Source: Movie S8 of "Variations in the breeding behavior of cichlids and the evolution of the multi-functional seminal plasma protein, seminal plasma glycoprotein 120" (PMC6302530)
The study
The authors compare cichlid fishes with different ways of fertilizing eggs and test what the seminal plasma protein SPP120 does to sperm, using full-length and truncated recombinant proteins made in E. coli.

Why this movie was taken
It belongs to a series in which different SPP120 constructs, or control buffer, are given to sperm to work out what each part of the protein does. Here sperm, by the methods from Mozambique tilapia (Oreochromis mossambicus), are exposed to NlcSPP, SPP120 lacking its N-terminal region. Single panel, dark-field light microscopy without fluorescence: unlabelled sperm appear bright on a dark background. The white arrows were added by the authors. Two protocols are described (protein at 10 µg/ml added to sperm in activating solution, or sperm placed in 30 µg/ml protein without calcium, then activated with CaCl2); which was used here is not stated. No clock or scale bar is visible, and the frame interval is not given.

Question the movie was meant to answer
How do sperm move, and how are they arranged in the field, in the presence of SPP120 lacking its N-terminal region?

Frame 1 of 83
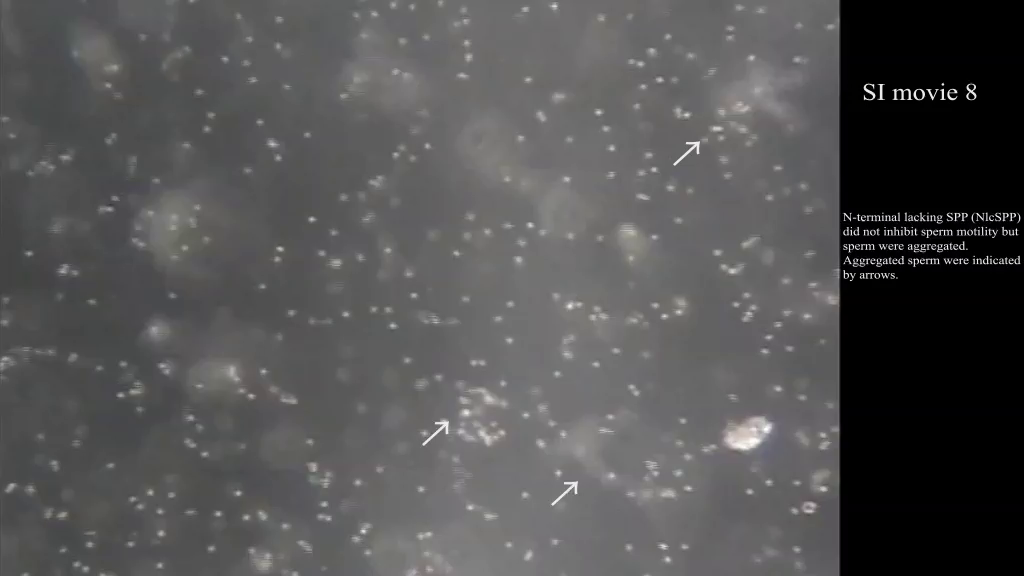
Each bright point is the head of a tilapia sperm, a small, compact cell driven by a single flagellum that is too thin to see clearly here. In fish like this, sperm stay quiescent in seminal plasma. Release into water changes the osmotic and ionic conditions, and with calcium this switches on dynein-driven flagellar beating, fuelled by ATP from a small store and a few mitochondria. From other work, SPP120 is a seminal plasma glycoprotein that can immobilize and aggregate sperm, which would keep ejaculated sperm together and save their energy. The experiment asks whether those two activities reside in different parts of the protein, by giving sperm a version without its N-terminal region.

At this moment most sperm are separate and spread through the fluid, while a minority sit in loose groups, most clearly in the ring-like cluster at the lower central arrow, where individual heads remain distinguishable. Hazy patches are probably clumps or other material above or below focus, and the dense bright body near the lower right could be a compact aggregate or debris. Some heads are drawn into short, comb-like streaks, which suggests movement, but one frame cannot separate swimming from drift. The authors' caption reports motility with aggregation; the following frames must show the former.

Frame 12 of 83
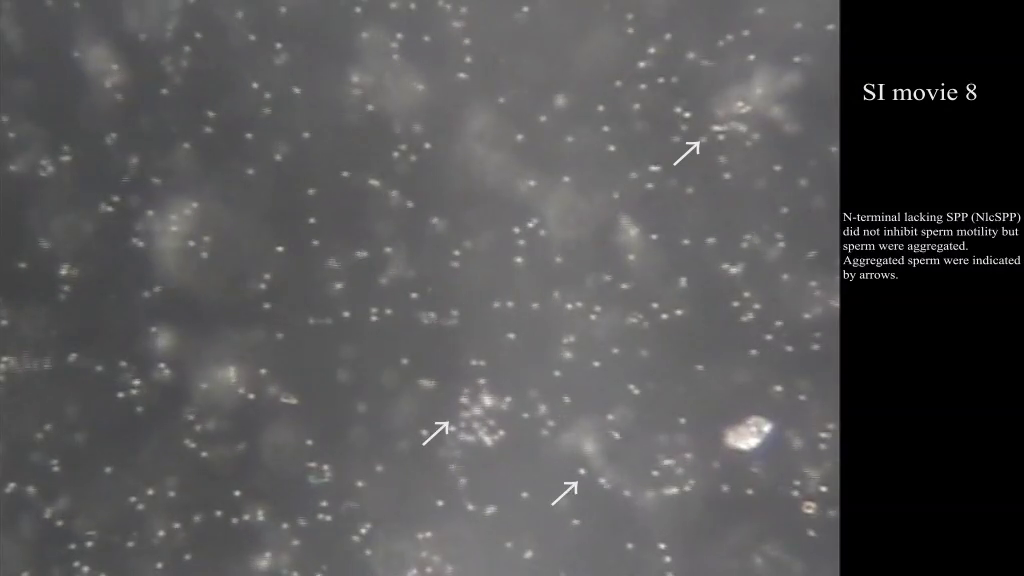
A minority of sperm are swimming under their own power, so NlcSPP has not immobilized the whole population. About a fifth of the heads that can be followed travel on smooth, straight or gently curved paths, advancing about half a head's width per frame, while roughly three fifths stay where they are. The travellers head in all directions, and neighbours take different courses; a bulk current would have given them one direction. In these cells dynein must still be driving the flagellum. The stationary heads may be inactive, spent or stuck to the glass. Some streaked heads remain in one place, so they are probably rocking on a tether rather than travelling.

The arrowed groups hold their positions, while heads within the lower central cluster shift relative to one another. That fits loose attachment, perhaps through tails or sticky protein, that confines cells without stopping their beat. The groups were already present at the start, so this interval shows persistence, not formation, and without the buffer control it cannot tie them to NlcSPP.

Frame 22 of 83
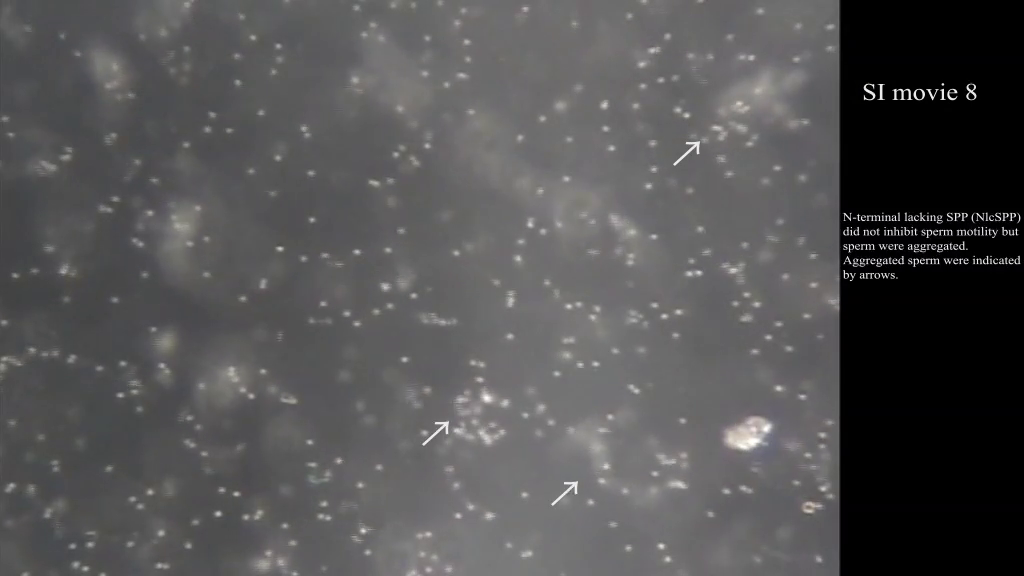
Swimming continues and brings sperm close to one another, so beating flagella still carry cells into contact in the presence of NlcSPP. Above the lower central cluster, one head keeps its place while two others reach it from different sides, until the three form one tight spot. Drift would have carried both visitors the same way, so their convergence is better explained by swimming. A little lower to the right, another sperm swims steadily up, at the pace of the other travellers, and by the end is passing between two stationary cells without touching either. The meeting at the tight spot could be how small groups begin, if sticky surfaces or entangled tails hold cells after contact, but cells passing at different depths would look the same, so lasting attachment remains to be shown.

The lower central cluster neither grows obviously nor breaks up, and its heads still jostle. Beside the lowest arrow, one head creeps along the hazy material more slowly than a free swimmer would, perhaps because it is weakly motile or partly held. Motility and grouping thus coexist here, consistent with the caption; NlcSPP's contribution still needs the control.

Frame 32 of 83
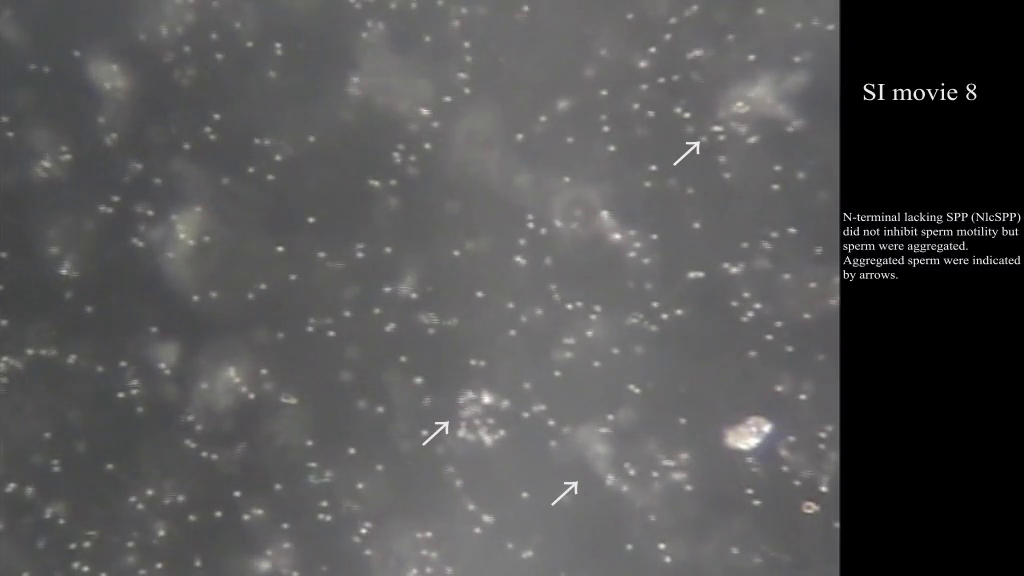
Sperm keep swimming in NlcSPP, and contact alone does not hold them together. The tight spot above the lower central cluster soon opens out: visiting heads move off to opposite sides, and the head that had kept its place throughout is left there alone, while the cell just below it hardly moves. The sperm farther right that had come between two stationary neighbours swims on past them without pausing. Both encounters now look like passages, or overlap at different depths, rather than the beginnings of aggregates. If NlcSPP makes sperm sticky, a brief touch is probably not always enough, or those flagella pulled free.

Below the hazy patch left of centre, one sperm bends steadily round through about half a circle. A current would not turn one cell like this among fixed neighbours; an asymmetrical flagellar beat near a surface, as in other sperm, probably does.

Sperm already in the lower central cluster remain together, their heads shifting slightly without any clear gain or loss of members. Above the lowest arrow, a streaked head rocks about one spot beside the hazy material, as expected if its flagellum beats while the cell is tethered. The system thus contains both free swimmers and restrained, still active cells; how the established cluster formed remains unseen.

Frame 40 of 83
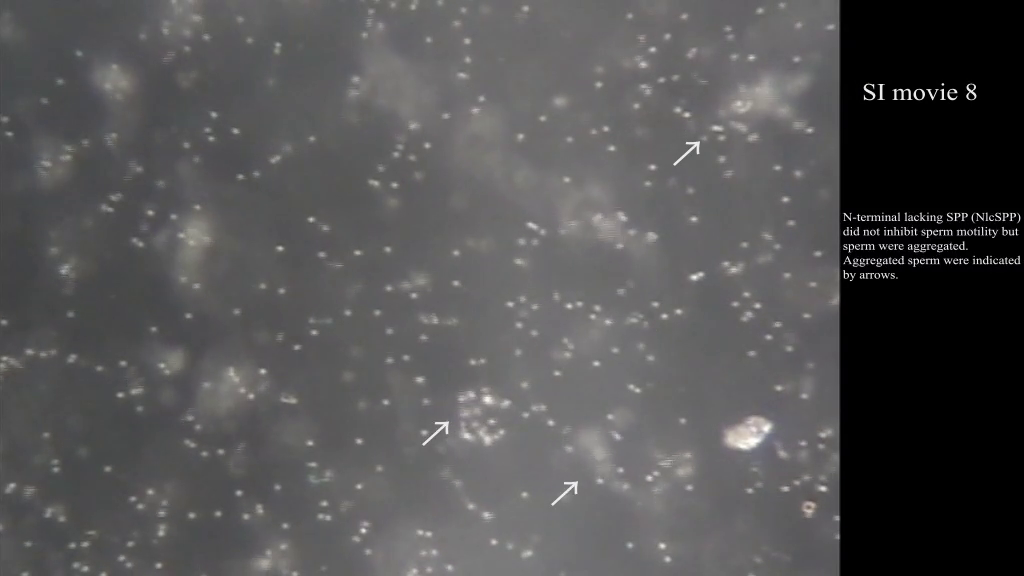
Sperm remain motile in NlcSPP, and the clearest evidence is that close neighbours take different courses. Below the hazy patch left of centre, the curving sperm comes over the top of its arc and heads back down, another travels toward the patch, and a third leaves in a different direction. Just to the right, a sperm moves away from a resting cell, and another slides past the same resting cell and continues, so that closeness did not capture it. A streaked head passes one fixed cell, turns and closes on a bright stationary cell; whether it attaches is not yet known.

Not all displacement is swimming. The hazy material on the left, with a few heads embedded in it, creeps slowly toward the lower right, as a weak flow above or below focus could cause. The sharp stationary heads do not follow it, probably because they are stuck to the glass. The travelling sperm outpace it several-fold and share no direction, so flow does not account for their movement.

The lower central cluster persists without clear recruitment or loss, so stable grouping continues alongside brief encounters among free sperm.

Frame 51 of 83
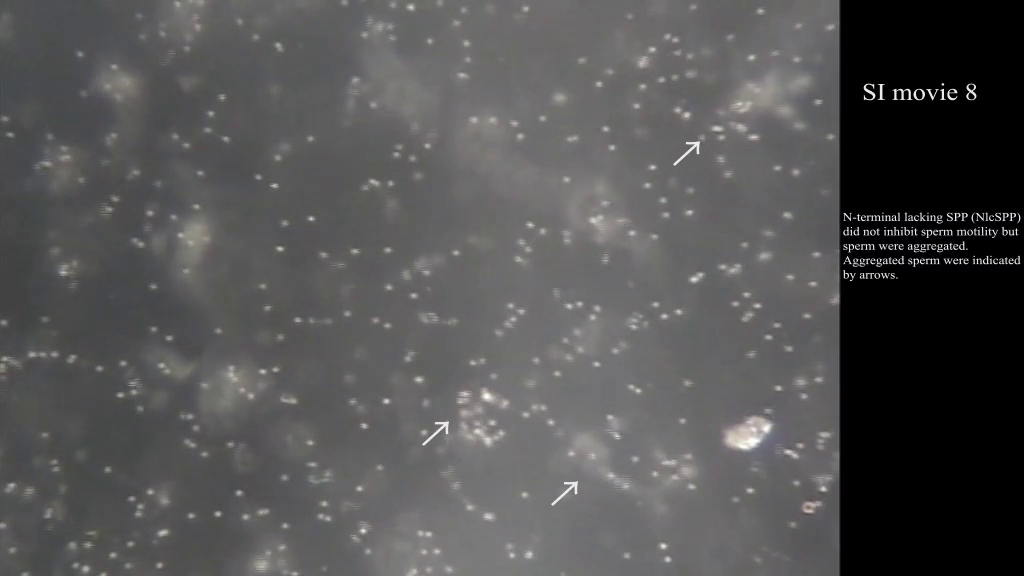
Sperm in NlcSPP keep meeting and parting, and one contact is now seen to end without capture. Right of the hazy patch left of centre, the streaked head reaches the bright stationary cell, lies against it for a few frames and then swims on along much the same line. Below the patch, the curving sperm closes a full circle about eight head widths across, which only self-propulsion can explain in a field of fixed cells.

Above and to the right of the lower central cluster, several travelling heads gather beside a cell that keeps its place. They pass through a compact, square-like arrangement, then spread into an oblique row. Identities are uncertain where heads meet, but the sperm entering this neighbourhood come from different sides, and others nearby leave on different courses, so swimming rather than a shared current rearranges it. Two or three heads in the row have slowed, which is how either adhesion or exhaustion would begin.

The lower central cluster keeps its place and broad outline, with no clear recruitment or release. Its cells are thus more firmly held than free sperm, perhaps by tangled tails or protein bridges. Streaked heads beside the haze near the lowest arrow suggest that restrained cells still beat.

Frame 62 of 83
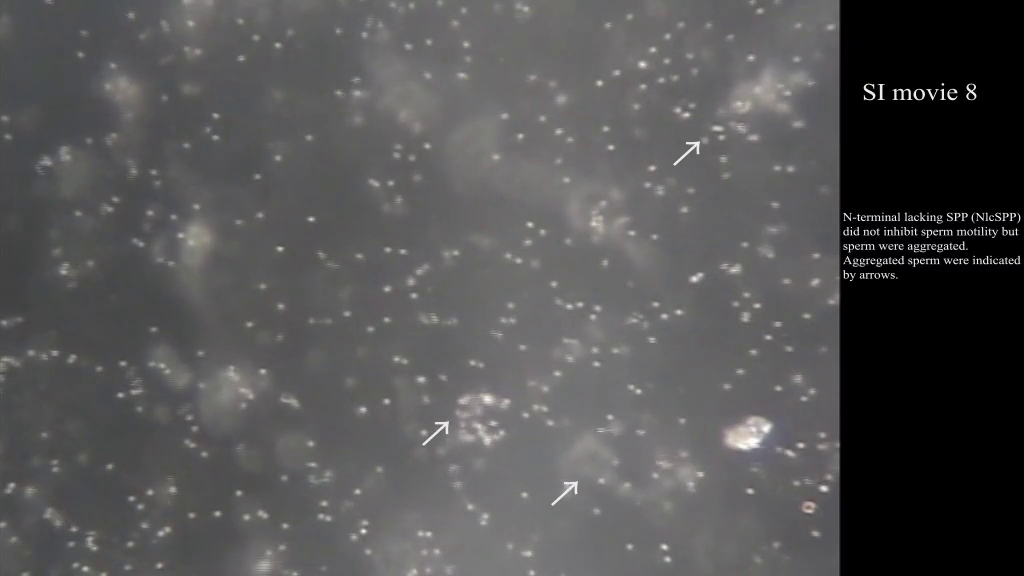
Free sperm still cross and part, but a few now settle beside one another. In the hazy patch above centre, sperm that had come close separate: one turns and swims steadily down through the haze, one follows the original line, and a third continues past a fixed cell. They move as fast as the other travellers, so neither weak motility nor slow flow is needed to explain it.

Above the lower central cluster, the oblique row resolves differently. One member swims away past the cell that has kept its place. Two others come to rest side by side, about two head widths apart, and a fourth stays just below them, its streaked head rocking in place. This is the first new grouping in the movie to hold for several frames. It could be adhesion between the cells, perhaps by their tails, or each could simply have stuck to the glass.

The lower central cluster keeps its place while its heads rearrange slightly and look more ring-like, so the bonds or tangled tails probably allow local movement but resist escape. Beside the lowest arrow, one head slips out of the haze and moves off below, leaving two quiet heads there, while the streaked head just above still rocks.

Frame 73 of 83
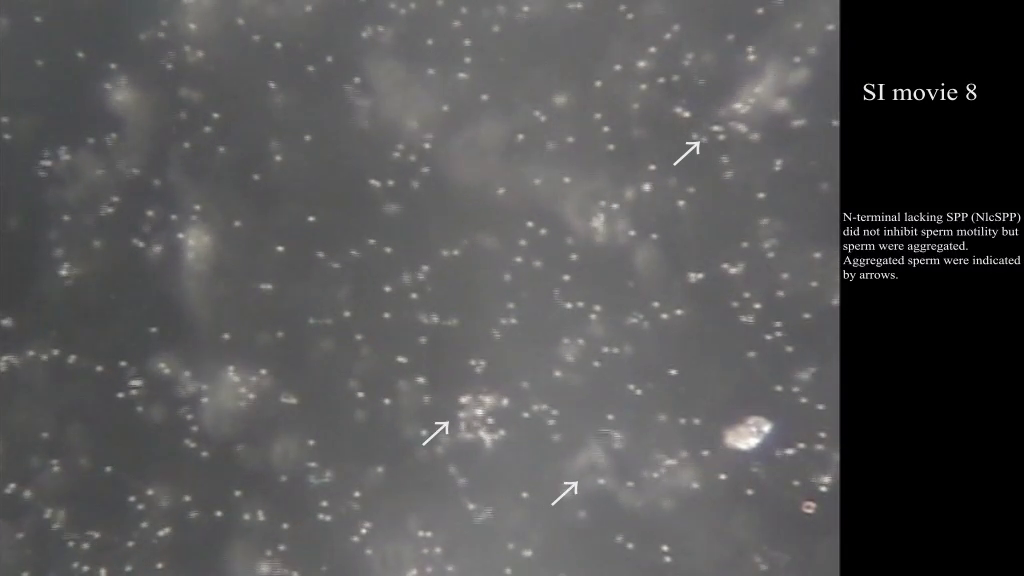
Swimming continues in NlcSPP, and another sperm now comes close to an existing pair. Just above the lower central cluster, two heads stay side by side while a third arrives from the right, lines up with them and ends in a tight trio. Since other close meetings here have come apart, this is contact, not yet proven adhesion. A little higher, the two heads that settled earlier hold their places with the third still rocking below them, so that small group is lasting longer than a chance crossing would.

Restraint can also end. Below the hazy patch above centre, a sperm that had been rocking on one spot stops rocking and swims steadily away on a nearly straight course. Its flagellum was evidently still active while it was held, and whatever held it, whether glass, haze or tail contact, was weak enough to break.

Above the lowest arrow, streaked heads keep changing outline while remaining in the same small area, as expected if restrained flagella still beat. The lower central cluster holds its place without clear gain or loss, so restrained and free, active sperm still coexist, as the caption says.

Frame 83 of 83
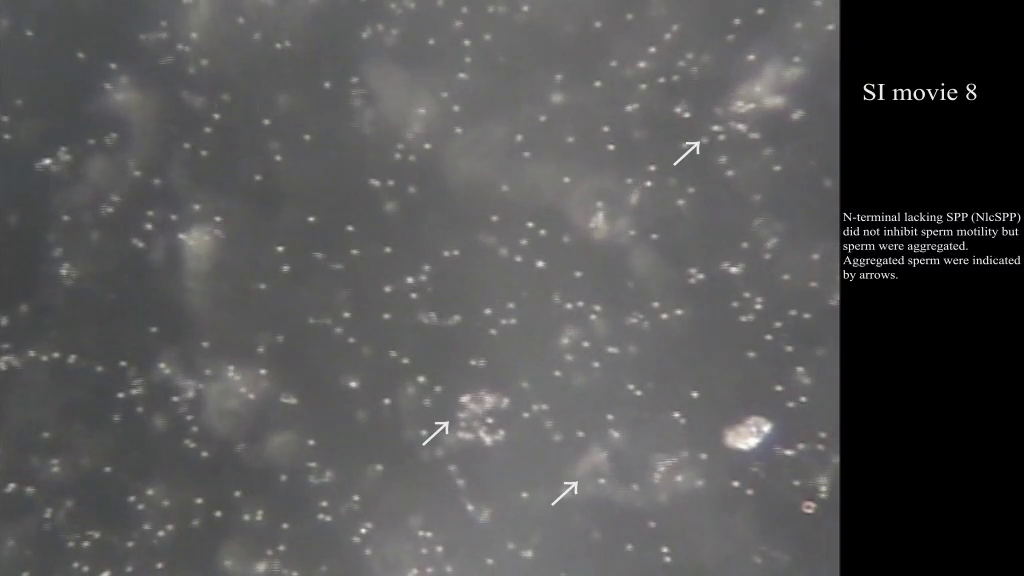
Sperm still swim and part in NlcSPP up to the last frame. The trio just above the lower central cluster comes apart almost at once: the visiting sperm leaves the pair and swims on past the cluster, so neither held it. Left of centre, two heads lie side by side; one stays put while the other, which had just swum up to it, lingers, edges round it slowly and then moves off at full pace. That slowing could be a weak attachment breaking or simply a cell turning beside an obstacle. A second sperm leaves the edge of the hazy patch below them, while another farther right takes a different course past a nearly fixed neighbour.

The two heads that settled above the lower central cluster remain side by side, with the third rocking below them, so at least one small grouping that assembled during the movie lasts to its end. The lower central cluster shifts internally and looks ring-like again, but it neither disperses nor clearly recruits, so its cells are probably held by stronger or multiple links, or by tangled tails.

The movie therefore shows motility alongside persistent groups, fitting the idea that immobilization needs the missing N-terminal region. The large groups predate it, so whether NlcSPP caused them depends on the buffer and full-length protein comparisons.

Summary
Tilapia sperm are driven by a dynein-powered flagellum that, from other work, is switched on by osmotic and ionic change with calcium. SPP120 is reported to immobilize and aggregate sperm. Without a clock, I can time events only by frame number. In NlcSPP, a steady minority of sperm swam throughout: about 19% of the heads that could be followed were travelling at the start and 13% at the end, at about half a head's width per frame, in all directions and often on curved paths. One closed a full circle between about frames 14 and 50. Around 60% stayed in place, apparently stuck to the glass or inactive. Weak flow moved the hazy material on the left slowly, but not the sharp stationary heads, and it cannot explain the swimmers. Most encounters were brief: heads that met by frame 22 had separated by frame 32, and a trio at frame 73 had lost its visitor by frame 76. One small grouping lasted: two heads settled side by side by about frame 57, with a third rocking below them, and stayed to frame 83. The lower central cluster persisted from frame 1 to 83, its heads shifting without clear gain or loss, so its cells are probably linked by protein or tangled tails. Streaked heads that rocked in place suggest that some restrained cells still beat; one swam free after frame 66.

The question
Mostly answered for motility, partly for grouping. With NlcSPP, a minority of sperm keep swimming in independent directions, while most heads barely move. Most are single or in small loose sets, and a minority form groups, clearest in the lower central cluster. Motility and grouping therefore coexist, as the caption says. The companion movies fit: sperm in Tris buffer swim across the field, with no comparable clumps seen in the frames examined; late in the full-length movie nearly all heads only drift together; and late in the N-terminal movie few swim. Full-length protein in dark field gives larger, branching, chain-like groups with few travelling cells. Those movies differ in optics, cell density or time after mixing, so motile fractions cannot be compared directly. Speeds in real units need a clock and scale. The main cluster predates frame 1, so this movie does not show NlcSPP causing it.

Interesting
Sperm may gather on the hazy material. About three heads can be made out in the patch above centre at the start and seven to eight from about frame 20 onward; the patch low on the left rises from about nine to fourteen. The loose group right of the lowest arrow does not gain heads. Drifting haze and focus could bring heads into view, so confidence is low; test with focal stacks, tracking and stained protein or mucus.

The lower central cluster is often ring-like, with heads around a darker middle. Tails may meet inside, or cells may surround an unseen core. Low confidence; label flagella and NlcSPP and image at high magnification.

The travelling share falls modestly, from 19% to 13%. Fish sperm have little stored energy, so some may be running down, but sticking to glass or to each other would look the same. The difference between travelling and fixed cells is certain; its cause is not. Viability dye, flagellar imaging, non-stick coated glass and a matched dark-field buffer control would separate these.

